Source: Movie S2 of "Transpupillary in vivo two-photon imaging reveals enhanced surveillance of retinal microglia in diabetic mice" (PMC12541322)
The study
The authors image the retina of living, anaesthetised, head-fixed mice through the pupil, using a custom contact lens and a long-working-distance glycerin objective, and study microglia in a diabetes model.

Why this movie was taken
It compares microglial process movement in a control (CTL, left; vehicle-injected) and a diabetic mouse (DM, right; streptozotocin, imaged 5 weeks after injection). Both are Cx3cr1-GFP/+ mice, whose microglia express GFP (shown in white/grey). Images were taken at one fixed depth, one scan per 4 s, corrected for lateral motion; five consecutive scans were combined per time point. Recording covers 10 min; the clock is printed in minutes, but the interval between displayed frames is not stated. Scale bar 50 µm. Author-drawn overlays: yellow dots, initial process-tip positions; red dots, end positions; green lines, tip trajectories; yellow polygons, area covered by each tip. Both supplied frames (first plain, last with yellow dots) read 0 min, so the sequence may be replayed with overlays; this is unsure.

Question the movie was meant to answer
How do the process tips of retinal microglia move over 10 min in a control and a diabetic mouse, and do the two differ?

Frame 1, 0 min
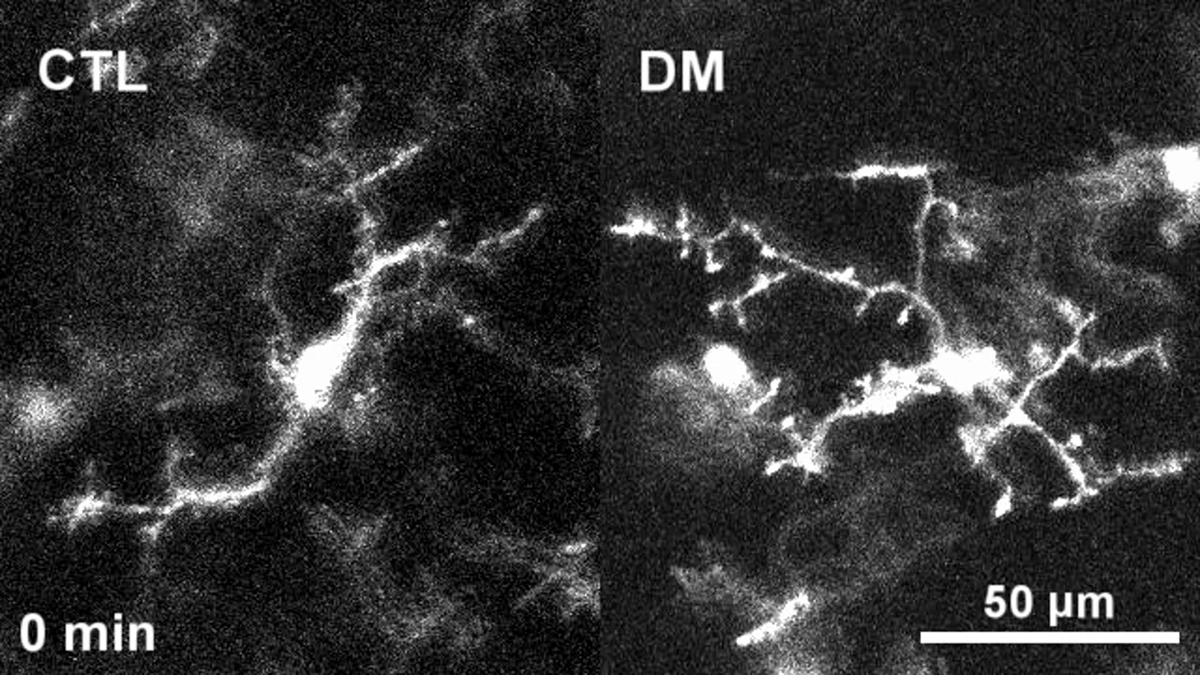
Microglia, the resident immune cells of the retina, keep a fairly stationary soma and send out branched processes whose tips sample the surrounding neurons, glia and vessels. In other work on healthy retina and brain, these tips extend and retract within minutes as actin is remodelled, with purinergic signals such as ATP and ADP biasing and drawing them toward disturbances. GFP expressed from the Cx3cr1 locus fills the cytoplasm, so it reports cell shape rather than activation or calcium. The experiment asks whether five weeks of streptozotocin diabetes, probably acting through high glucose, altered neuronal activity or early vascular stress, changes this surveillance.

At the start, both cells are ramified, and neither has rounded into an amoeboid form. The control microglion has a compact, elongated soma with two main trunks that branch toward their ends. The diabetic cell has an irregular, bright central region and more in-focus branches, many bearing short side twigs and bulbous endings. Both arbors span roughly 110 µm. With one cell per condition and a single optical plane, where fainter processes lie out of focus, the difference in branching cannot be assigned to diabetes. Motility cannot yet be judged; this frame only sets the starting tip positions.

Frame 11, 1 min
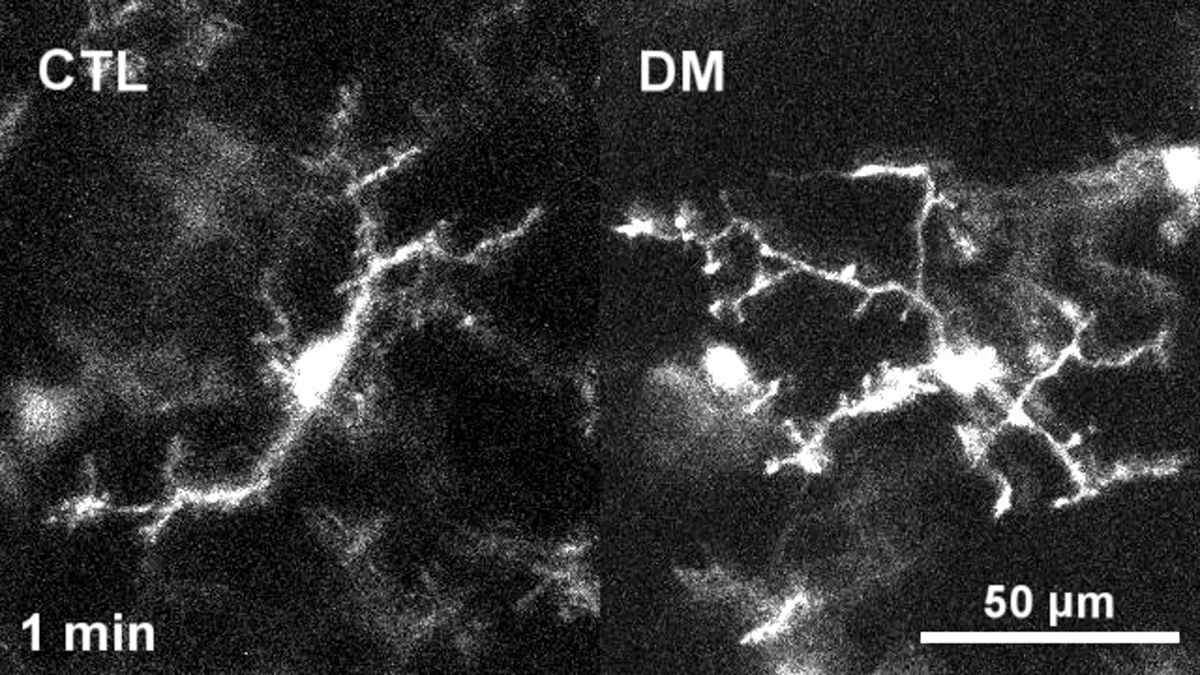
Over about a minute, both microglia remodel their fine twigs while their somata and main trunks hold still, which is the pattern expected of surveillance rather than migration. In the diabetic cell, the hooked side branch on the ascending process loses its curled end, and a nearby bulb-tipped twig thins to a plain stub. Below the soma, a bulbous ending stays in place while its connecting shaft becomes clearer, and a knob that seemed detached is now joined to its parent branch.

The control cell also changes: a twig on its lower arbor lengthens slightly, a faint one beside it shortens, and small side twigs sharpen next to the soma. These shifts of a few micrometres probably reflect local actin assembly and disassembly, with growth in one twig independent of loss in its neighbour. Tilting into or out of the single focal plane could mimic some of them, especially the newly visible connections. Neither arbor is converging on a target, and one interval cannot rank their motility.

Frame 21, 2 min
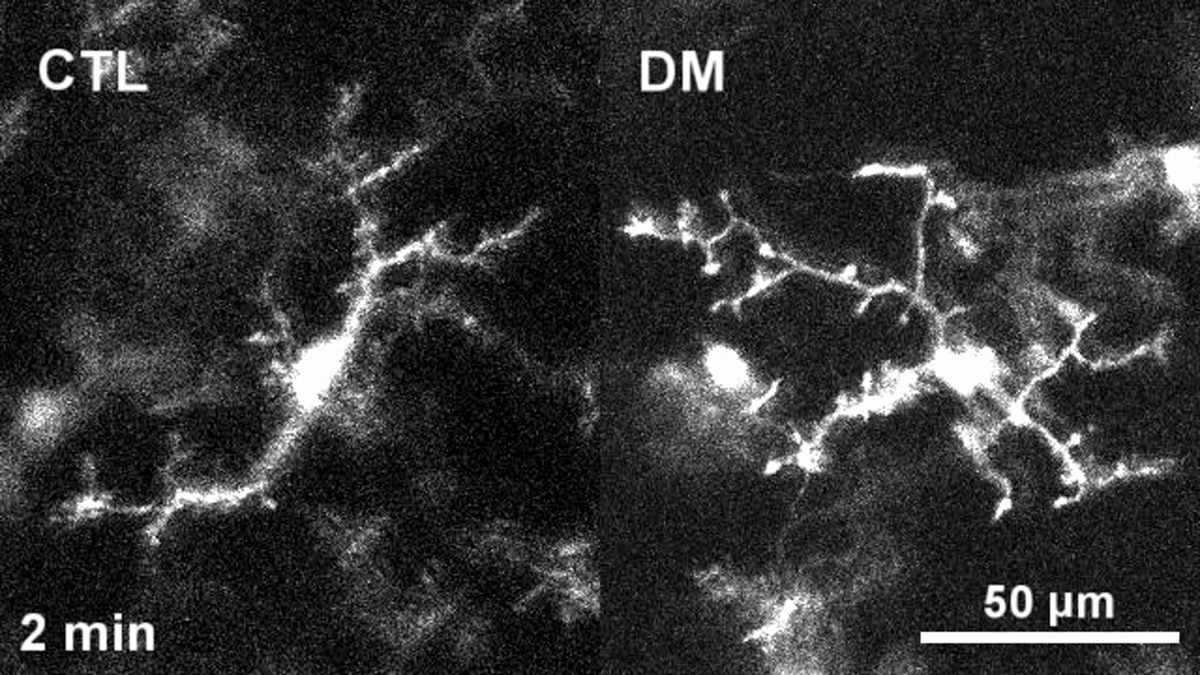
Both microglia keep sampling by exchanging fine twigs on a stable scaffold, with gains and losses on the same arbor. In the diabetic cell, a twig of about 4-5 µm appears on the trunk just above the soma, and the twig that had lost its hook now ends in a bulb. A bulb-tipped twig also becomes distinct on the long lateral process, while the fork beside the lower-left branch cluster shrinks.

From that cluster, a hair-thin, beaded thread now runs some 8-9 µm outward. Part of it was already faintly visible a minute ago, so it has probably both lengthened and come better into focus; it seems to continue farther only because it meets a dim, out-of-focus loop that has been there since the start. It resembles the actin-based filopodia that probe at fine scale in brain microglia.

The control cell sprouts a short nub at its lower bend and sharpens a twig beside the soma, while another lower twig fades and the far tip retracts slightly. This balanced turnover probably reflects local actin control, and neither cell shows a directed response.

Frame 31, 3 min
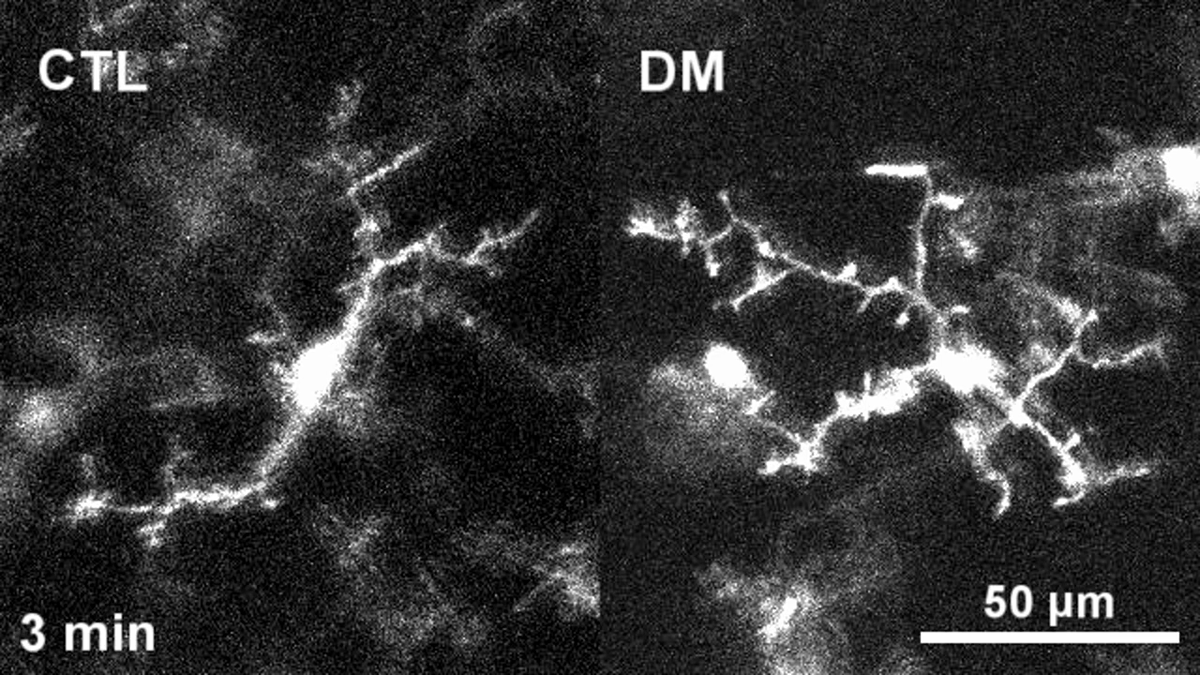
Both microglia keep their somata and trunks fixed while their tips turn over, and in the diabetic cell this minute leans toward withdrawal. The largest loss is on the outward twig of its lower-right cluster, which pulls back by about 5 µm. A twig beside the bright neighbouring GFP-positive body draws in by roughly 4 µm, and the blunt tip of the bent ascending process by about 2 µm. The hair-thin thread below the lower-left cluster is gone, as is a fainter one ahead of the ascending tip. Thin actin-based filopodia can collapse within a minute in brain microglia, so rapid retraction is plausible for the threads, but a slight tilt out of the focal plane would also hide them.

Loss is not uniform: a side twig near the bend straightens outward, and a thin link between the lower-left cluster and the twig beside the neighbouring body becomes clearer. The new twig above the soma and the nearby knob now look cut off from their parents, probably because their shafts lie out of focus rather than because they broke.

The control cell changes less, with a faint twig beside its soma fading and a lower twig becoming more branched. One interval does not establish a difference between conditions.

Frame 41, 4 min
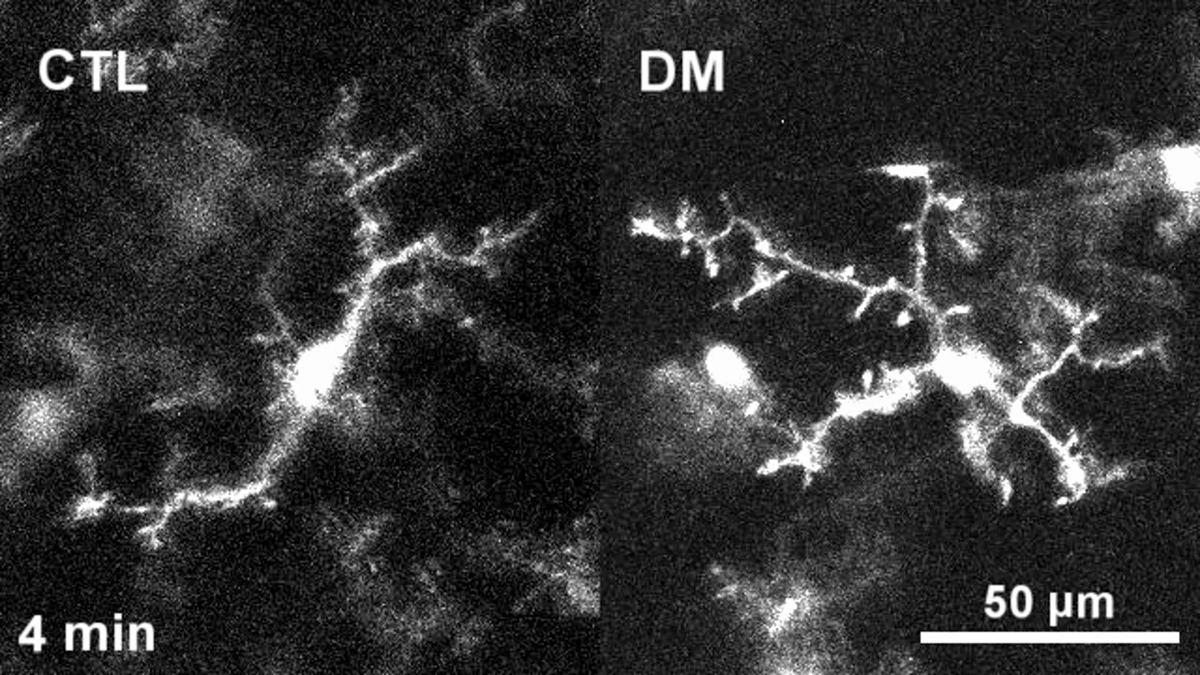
Both microglia continue local turnover, with withdrawal and outgrowth side by side on the diabetic cell. The thick end of its ascending process tapers back about 3 µm and leaves a thin thread, probably because cytoplasm drains from the tip before the finest extension collapses. Lower down the same process, a new side twig of about 3 µm emerges, so branches are being controlled locally rather than by a cell-wide switch. The outward twig of the lower-right cluster shortens by a further 4-5 µm, the twig beside the neighbouring GFP-positive body shrinks to a short stub, and the curved process below the soma loses about 2 µm.

The twig above the soma is joined to its trunk again, supporting the earlier view that its shaft had only left the focal plane.

In the control cell, a short knob-ended twig beside the soma thins and the straight upper twig shortens by 2-3 µm. A curved thread between the soma and the lower arbor, faintly visible in earlier minutes, stays in place. Neither arbor turns toward a common target.

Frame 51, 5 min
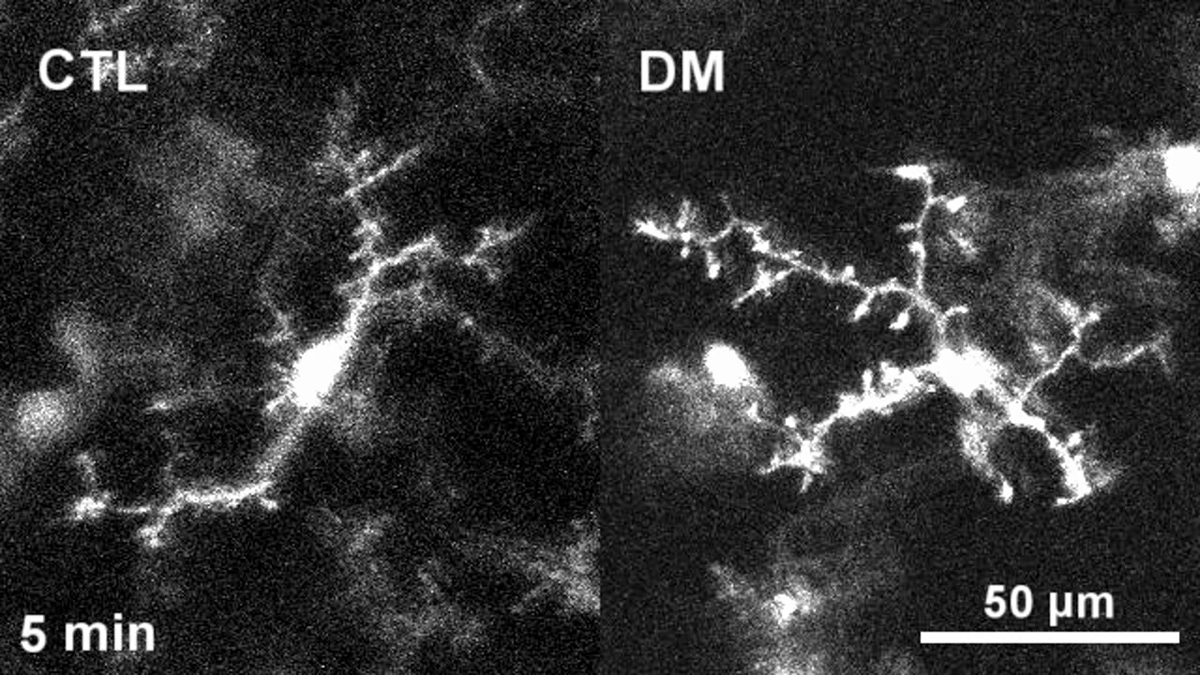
Both microglia keep their scaffold while redistributing material at its ends, and on the diabetic cell several twigs change shape more than length. The twig under the lateral process swells into a bulb, a bud enlarges on the ascending process, and a small bright knob appears beside the lower-left branch cluster. These swellings probably reflect local actin or membrane and cytoplasm accumulating at a tip. Nearby, that cluster's club-like end thins to a point while its downward twig lengthens by about 1-2 µm.

The thick end of the ascending process pulls back another 2-2.5 µm and its thread fades, consistent with continued withdrawal. The outward twig of the lower-right cluster draws in by a few micrometres more, leaving a diffuse fringe. The isolated knob above the soma is visibly joined to the trunk again, so it had not broken off.

In the control cell, the upper outer tip shortens by roughly 3 µm, and the shaft of the curved thread between soma and lower arbor dims while its tip stays bright, perhaps by refocusing. Turnover remains local in both cells.

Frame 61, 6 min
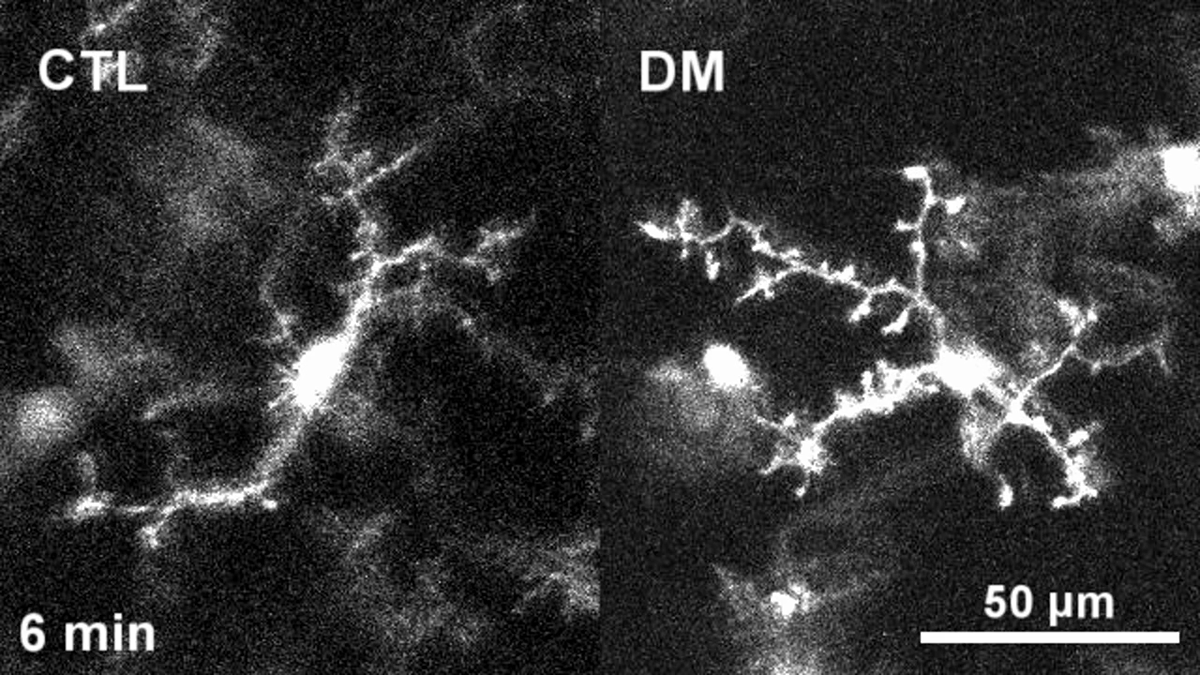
Both microglia continue surveying from fixed somata and trunks, and the diabetic cell shows how quickly a probe can be taken back. The twig above its soma, first seen at 2 min, is no longer visible, and the fine twig at the bend of the lateral process fades to a nub. Retraction is likely, although both have varied with focus before. A neighbouring twig goes the other way: its rounded knob stretches into a foot-shaped end about 2 µm longer, probably as actin-driven protrusion resumes. The ascending process withdraws about another 1-1.5 µm, while a side twig below its tip broadens and splays.

On the lower-right cluster, one side twig enlarges outward and the basal twig gains a bulb, as does the downward twig of the lower-left cluster. Tip swelling is thus recurrent here, probably reflecting local build-up of cytoplasm or membrane, with no shared direction.

The control cell also gains ground: the curved thread between its soma and lower arbor brightens and its tip reaches 2-3 µm farther out, which focus alone would not easily give. Its upper outer branch continues to shorten at the end while thickening and forking behind it.

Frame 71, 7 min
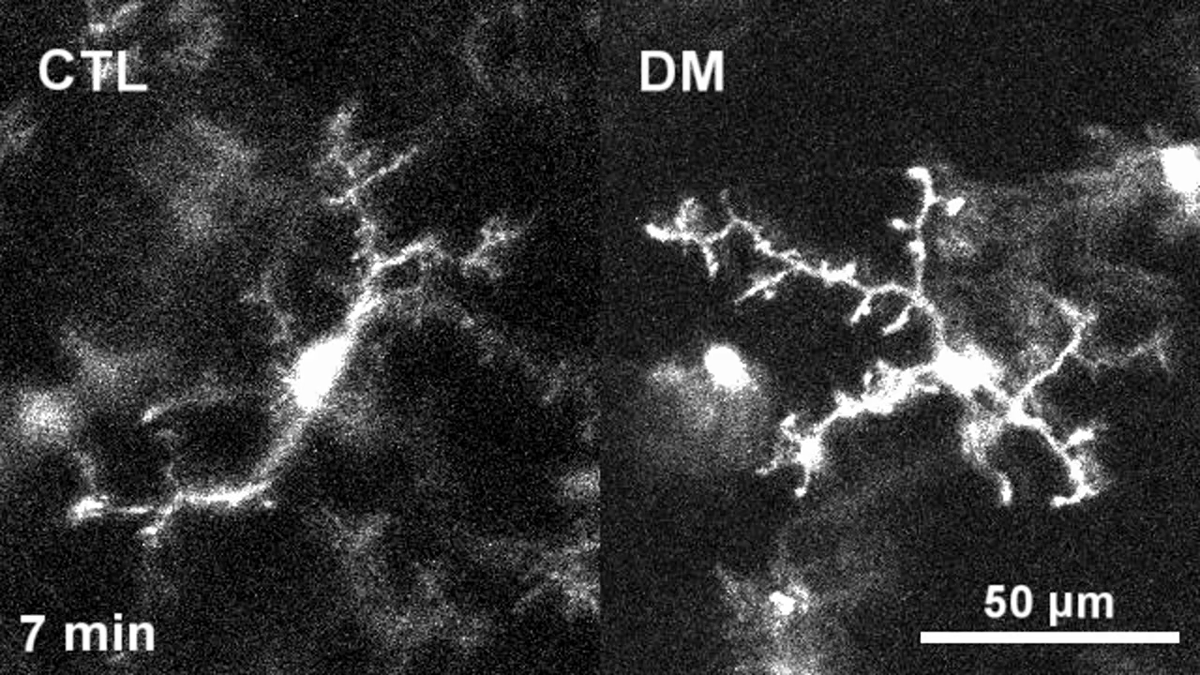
Both microglia again remodel tips on a fixed soma and trunk, and the diabetic cell mainly takes back fine probes while reshaping others. A thread of about 5-6 µm beside the lower-left cluster, the last remnant of the twig near the neighbouring GFP-positive body, disappears as the twig next to it thickens into a bulb. The sharp end of the long lateral process becomes blunt, pulling back roughly 1.5 µm, and the ascending process loses about another 1 µm. Where the lateral process bends, a thin twig of about 4-5 µm returns; it was visible until 5 min, so it either regrew along its old path or came back into focus.

Swelling proves reversible: two twigs nearer the soma narrow from their knobbed and foot-shaped ends, while the ragged side twig on the ascending process rounds into a knob on a thin neck. Tips thus probably alternate between protruding and gathering cytoplasm as local actin turns over. The knob below the lateral process now joins its shaft, probably by refocusing.

In the control cell, a new side twig of about 4-5 µm juts from the end of the fine process rising beside the soma, where there was nothing above background a minute ago, and the curved thread facing the lower arbor sharpens. Remodelling is clearer in the diabetic cell, but its brighter, better-focused twigs also make changes easier to detect.

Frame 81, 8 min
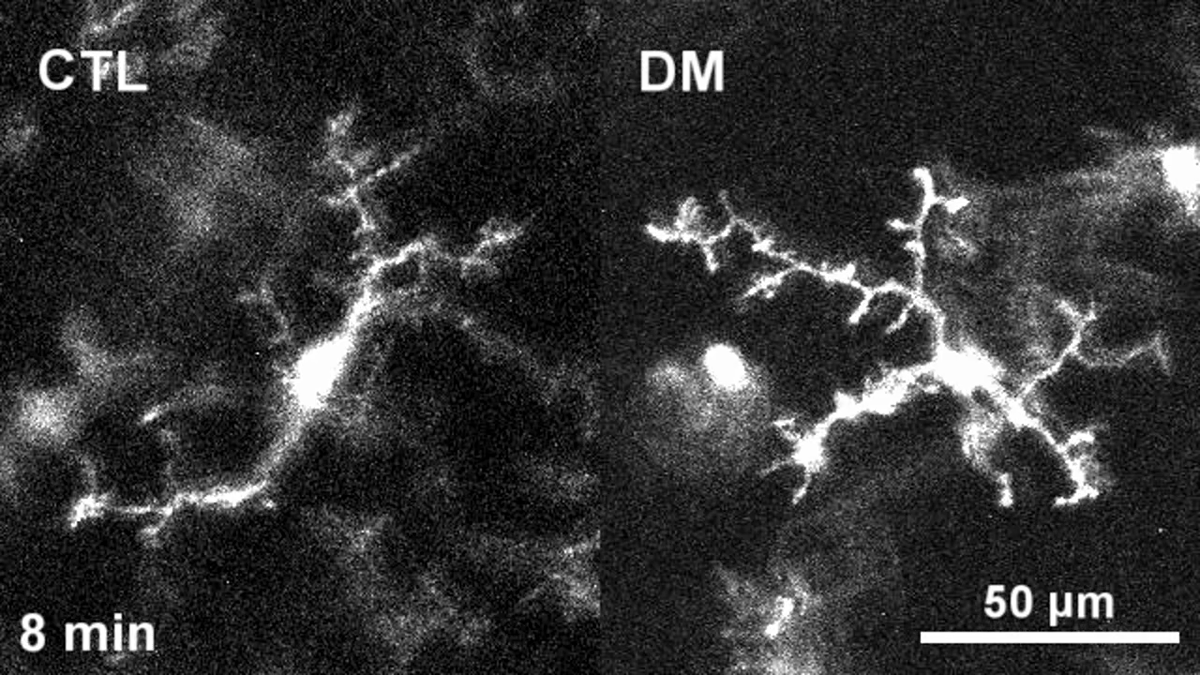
Both microglia keep surveying from a fixed soma and trunks, and on the diabetic cell several swollen tips have gone back to slender probes. At the lower-left cluster, the downward twig loses its bulb and tapers as it reaches about 2 µm farther. The thick upper twig also thins and points outward by a similar amount, while the outer twig drops its knob without clearly lengthening. This supports alternation between gathering and protruding, with actin-driven extension probably drawing on cytoplasm and membrane held in the bulb.

Other tips differ: the knob on the ascending process spreads into a splayed end, a twig near the soma regains a rounded tip, and the side branch of the long lateral process thickens as its point pulls back about 1 µm. Control therefore still appears local.

In the control cell, the upper outer branch brightens and joins its trunk more continuously while the curved thread beside the soma dims, probably mostly through focus.

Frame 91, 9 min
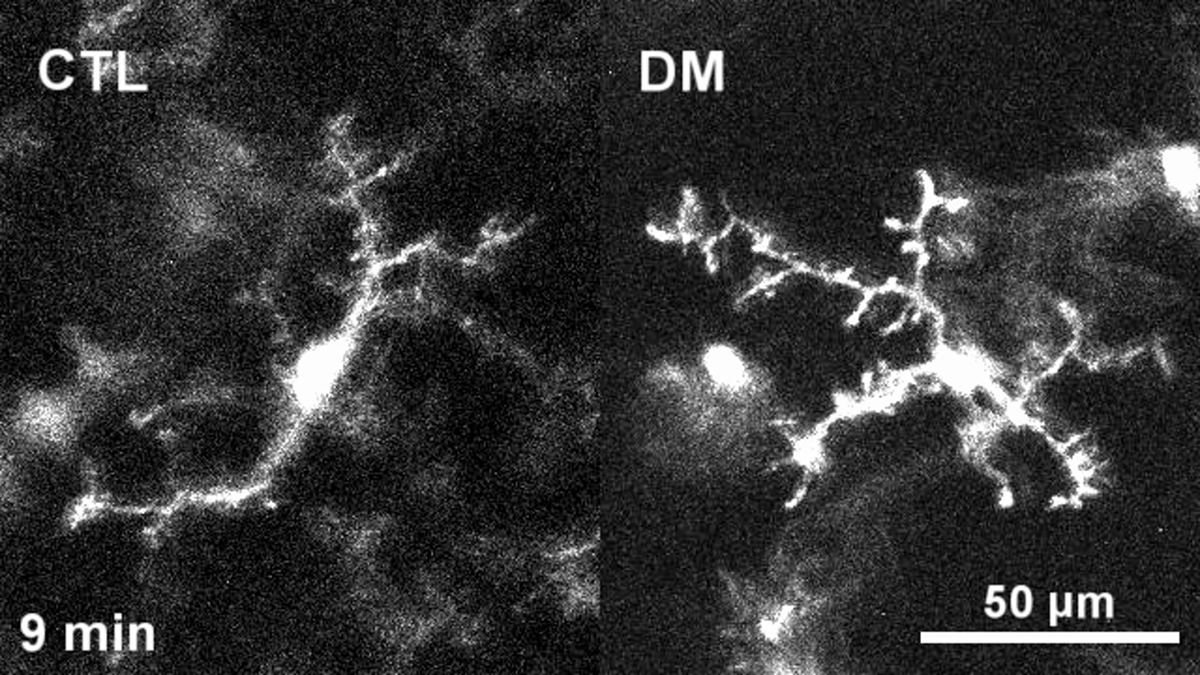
Both microglia keep exploring from fixed somata and trunks, and the diabetic cell now puts out several fine probes at once. In its lower-right cluster, the thick side twig sharpens to a point and thin spikes fan out beneath it. This probably marks a shift from gathered cytoplasm to filopodium-like, actin-driven protrusion. Short upright twigs also become distinct along the lower-left trunk, and a nub appears on the trunk above the soma, on the opposite side from the twig that faded at 6 min, so it is a new site rather than regrowth. The downward twig of the lower-left cluster reaches about 1-2 µm farther, and a knob-ended twig stands out at the far end of the lateral process.

Elsewhere the cell withdraws: the forked branch to the right of the soma loses one arm, and the outer thread of the lower-left cluster shortens. Two side twigs on the ascending process round up again, supporting reversible swelling.

In the control cell, the curved thread between soma and lower arbor brightens, gains about 2 µm and ends in a small fork. Its straight upper twig fades or shortens by up to 3 µm, so here too growth and loss run side by side.

